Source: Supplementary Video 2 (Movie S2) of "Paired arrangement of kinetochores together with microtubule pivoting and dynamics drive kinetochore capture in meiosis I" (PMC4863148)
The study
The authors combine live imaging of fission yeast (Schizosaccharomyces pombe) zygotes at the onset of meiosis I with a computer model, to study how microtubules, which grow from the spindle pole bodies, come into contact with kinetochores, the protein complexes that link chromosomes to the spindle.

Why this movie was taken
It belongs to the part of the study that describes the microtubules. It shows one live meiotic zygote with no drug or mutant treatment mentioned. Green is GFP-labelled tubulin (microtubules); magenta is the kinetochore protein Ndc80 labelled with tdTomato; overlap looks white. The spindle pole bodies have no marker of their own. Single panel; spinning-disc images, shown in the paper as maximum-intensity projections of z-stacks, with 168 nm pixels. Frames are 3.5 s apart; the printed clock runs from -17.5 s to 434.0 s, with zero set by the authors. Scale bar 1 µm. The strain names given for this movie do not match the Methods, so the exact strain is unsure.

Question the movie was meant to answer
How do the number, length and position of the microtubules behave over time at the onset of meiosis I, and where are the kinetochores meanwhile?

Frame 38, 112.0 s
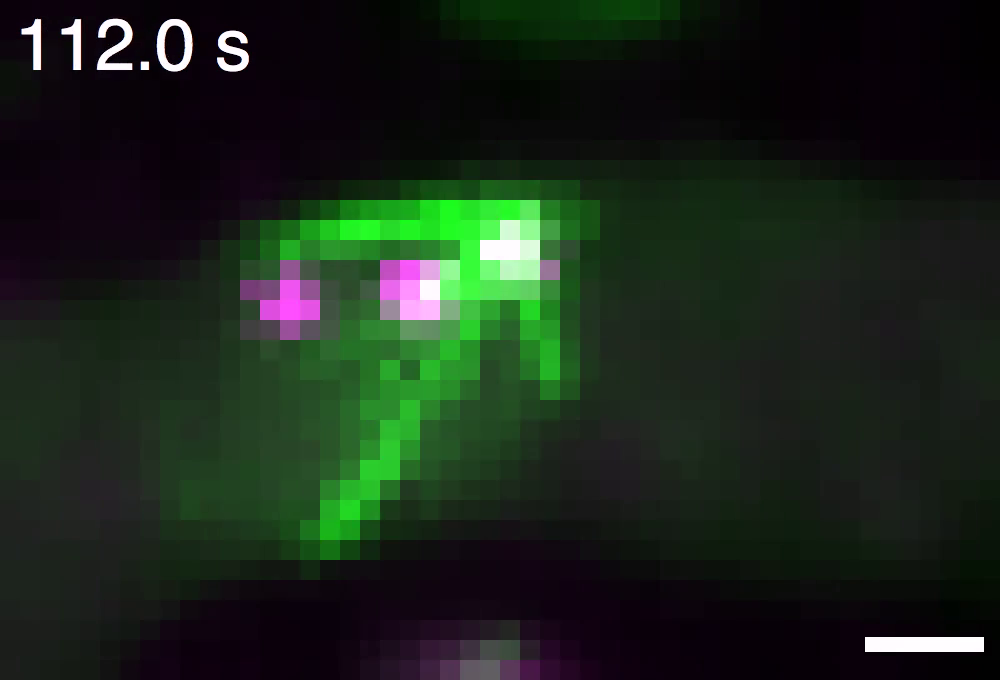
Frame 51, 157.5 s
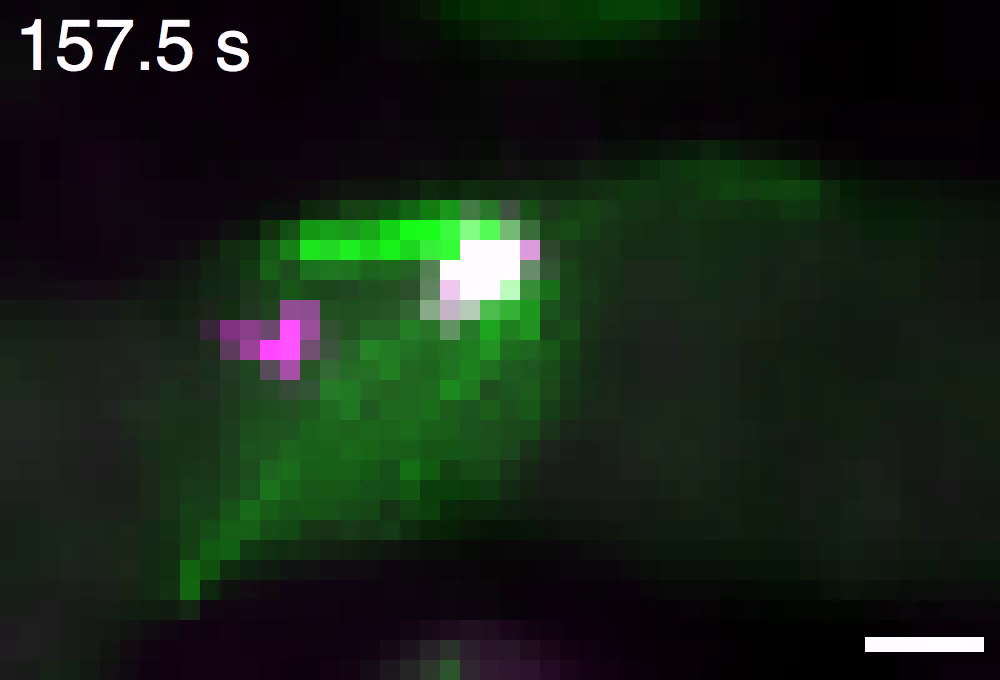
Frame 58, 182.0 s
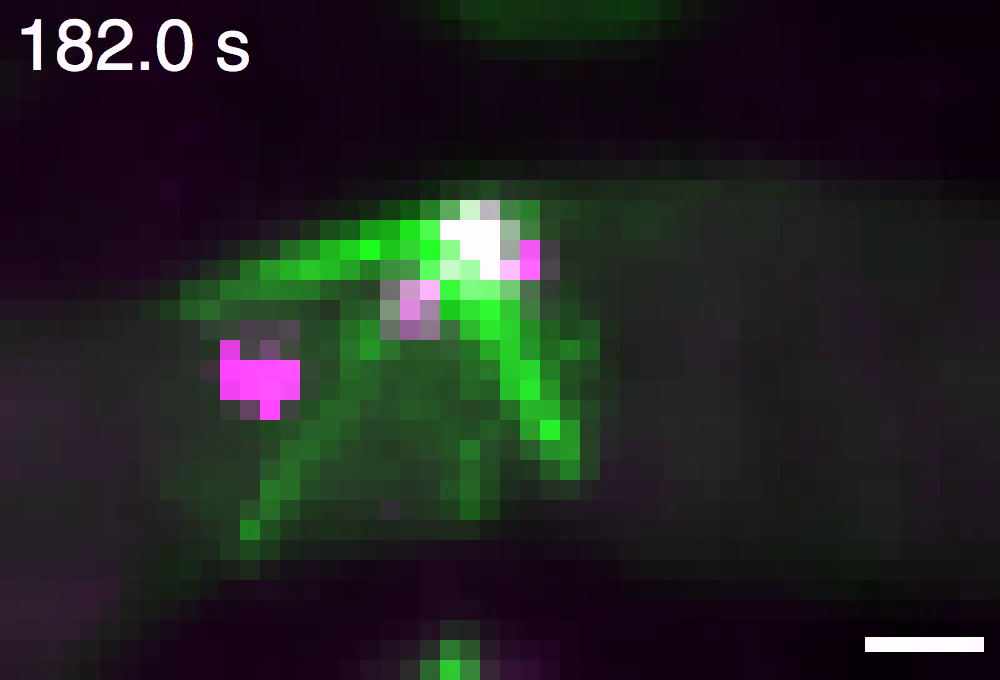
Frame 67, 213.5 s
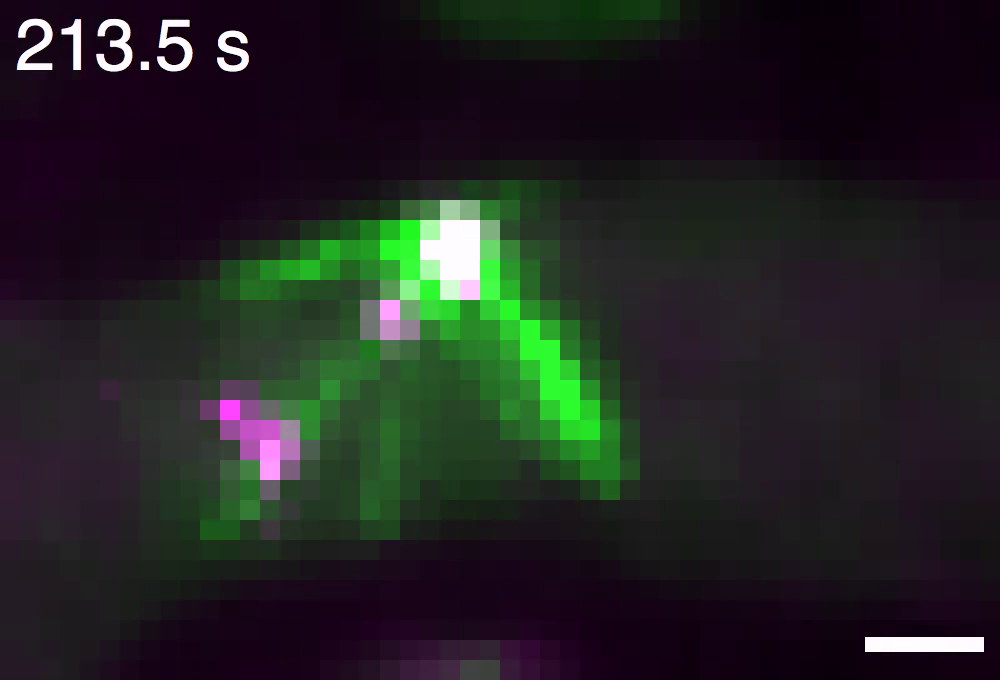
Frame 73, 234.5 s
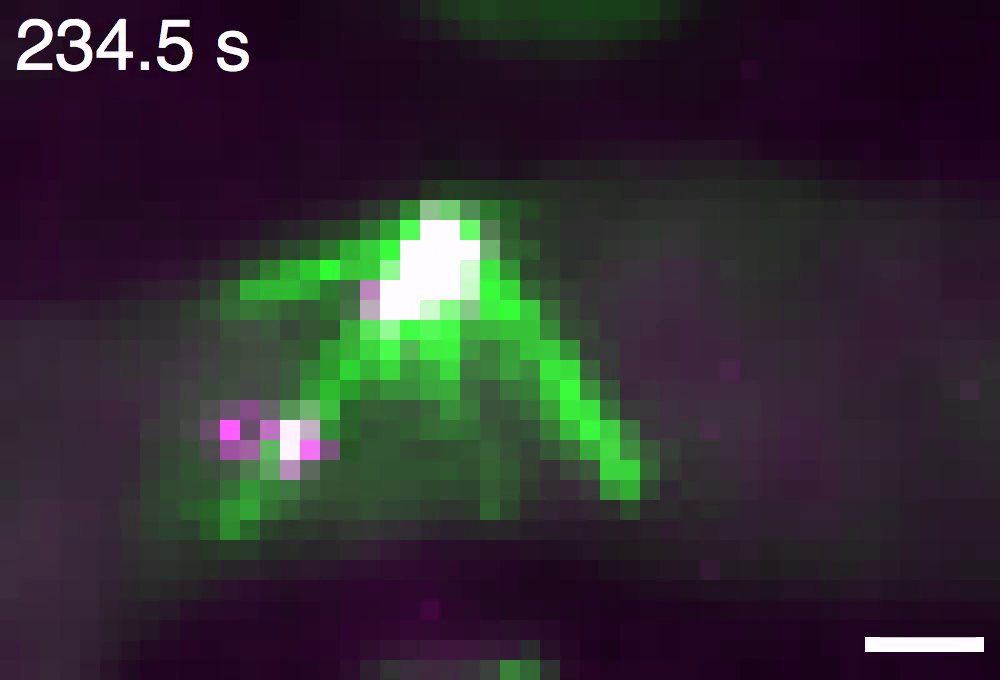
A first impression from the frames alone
Kinetochores repeatedly stall or return at a similar stand-off distance from the pole. Seen, using distances in the notes: the second group's lagging focus stands 0.8-0.9 µm out around 112-143.5 s and 0.7-0.8 µm out around 171-216 s. The third group pauses near 0.9-1.0 µm between about 255 and 283 s, and late foci reappear 0.7-0.8 µm from the cluster at 332.5 and 364-385 s. The notes treat these as separate slips or pauses. Inference: the shared distance could reflect a change from fast side-on transport to holding by a short end-on microtubule, a chromatin or homologue-linkage spring balancing poleward pull, crowding at the pole, or plus-end-directed forces on chromosome arms. Some may be the same kinetochore pair.

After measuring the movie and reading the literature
Lagging kinetochores wait just outside the pole
In a fission yeast cell entering meiosis, chromosome attachment points being collected at the spindle pole sometimes wait for tens of seconds a little under one micrometre away; the waiting is real and already plotted in the source paper, but the seemingly shared distance lies just where two glowing spots stop blurring together, so a special distance is not shown.

The tests that could show a special stopping distance either came out against it or cannot be run here: there are no 3D positions, no marked pairs and no mutants, and two zygotes are too few.

At the start of meiosis I, fission yeast kinetochores are gathered to the spindle pole. The first reader noticed several stopping or reappearing 0.7-1.0 µm out.

The stops are real: three of four proposed episodes, from two kinetochore groups in one cell. A second-group focus stood 0.86 ± 0.10 µm from the pole cluster for 15 frames, was lost in the cluster, then stood at 0.73 ± 0.07 µm for 15 more. The third-group leader hovered at 0.92 ± 0.14 µm, ranging from 0.59 to 1.08, with its follower at first still near 1.6 µm. The late foci are only an elongated cluster. From the tubulin focus the distances are 0.54-0.72 µm.

The shared distance is not established. A spot pasted beside the saturated cluster becomes reliably separable only at about 0.7-0.8 µm, in this movie and in Movie S1, and the distance peaks begin there. Agreement between pauses could be chance (P 0.01-0.32). This movie has few foci at 0.9-1.35 µm, which blur does not explain, but in Movie S1 the left-hand focus shows a near peak (0.87 ± 0.10 µm) and the right-hand foci do not. Movie S3 shows no kinetochores.

Nor is holding shown. The waiting focus spread less than the free pair, but simulated free diffusion at the paper's rate, gated as in my tracking, gives spreads as small with P 0.05-0.62.

The likeliest reading is already in the paper. One kinetochore of a pair is reeled in; its partner is drawn near and moves randomly until caught. Fig 1F plots such waits at about 0.75-1.2 µm and Fig 1C has its densest cloud there. Fig 2, made from this movie, shows only microtubules; Figs 3-5 are model and cartoon.

What is left over is one leader stall. Pausing of kinetochore-carrying tips is known at this stage (PMC9701203), and pauses at lateral attachments are known in budding yeast (PMC3277888). No microtubule could be assigned to the second-group laggard, so the mechanism is untested.

Verdict: real pauses, plotted in the source paper; the common distance is substantially a measurement limit.

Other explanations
1. Resolution or saturation alone. FOR: floor at 0.7-0.8 µm in both movies, just where the peaks begin. AGAINST: it cannot hold a focus for 15 frames. Sole cause 0.1; contributor to the inner edge, near certain.

2. Elastic homologue linkage setting a distance. FOR: the paper suggests a viscoelastic link as a model extension. AGAINST: the restraint test came out negative, and the inter-kinetochore distance in Fig 1F rises from 0.25 to about 1.2 µm with no plateau. 0.1.

3. Hold-up at side-on to end-on conversion. FOR: in budding yeast microtubule ends pause about 38 s on average at a laterally bound kinetochore before rescue; green continues beyond the third-group leader (230 at the focus, 174 at +0.34 µm), though one off-axis ray there is as bright (197). AGAINST: for the second-group laggard green beyond the focus is not above off-axis in the first pause (117 against 121). 0.1.

4. Crowding, or plus-end-directed force on arms. No evidence either way. 0.05.

5. Different 3D distances that agree in projection. Positions were measured in projections, axial point-spread about 800 nm; cannot be excluded here.

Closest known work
PMC4863148 (source, opened): same organism, stage and behaviour; the near-pole wait is plotted (Fig 1C,F) but not named as a distance. Left as new after it: at most one leader stall, n=1.

PMC9701203 (Dis1; opened in part): kinetochore retrieval at meiosis I onset in fission yeast; scores polymerisation, pulling, pause and detachment at kinetochore-carrying tips. Same kind of pause; no stand-off distance in the passages read.

PMC3277888 (opened in part): budding yeast, about 38 s pause of the microtubule end at a laterally bound kinetochore before rescue. Different organism and stage.

PMC8061696 (opened in part): centromere oscillation at metaphase I in fission yeast, needing chiasmata and Dam1. Later stage.

PMC2291439 (fission yeast kinetochore recapture): tried, not in the open collection, so not checked.

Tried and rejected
- Restraint of the pausing focus. A first comparison looked positive (MSD at 28 s 0.021 and 0.016 µm² against about 0.10 for the free third group). A simulation of free diffusion with the same distance gate gave P 0.05-0.31 (tubulin reference) and 0.40-0.62 (cluster reference), so I withdraw it.
- Shared distance by chance agreement: P 0.008 to 0.32 depending on null, reference and grouping; not decisive.
- Real outer edge: present in this movie, only partly in Movie S1, and absent for its right-hand foci.
- A microtubule through the stalled focus: none assignable to the second-group laggard.
- Late slips as repeats: elongation of the cluster at the resolution limit.
- Pole reference: distances change by about 0.15-0.2 µm with the choice, as the poles have no marker.
- Movie S1 pole finding fails once the bar-like spindle forms.
- Not possible with these movies: 3D distance, pair identity, mutants.

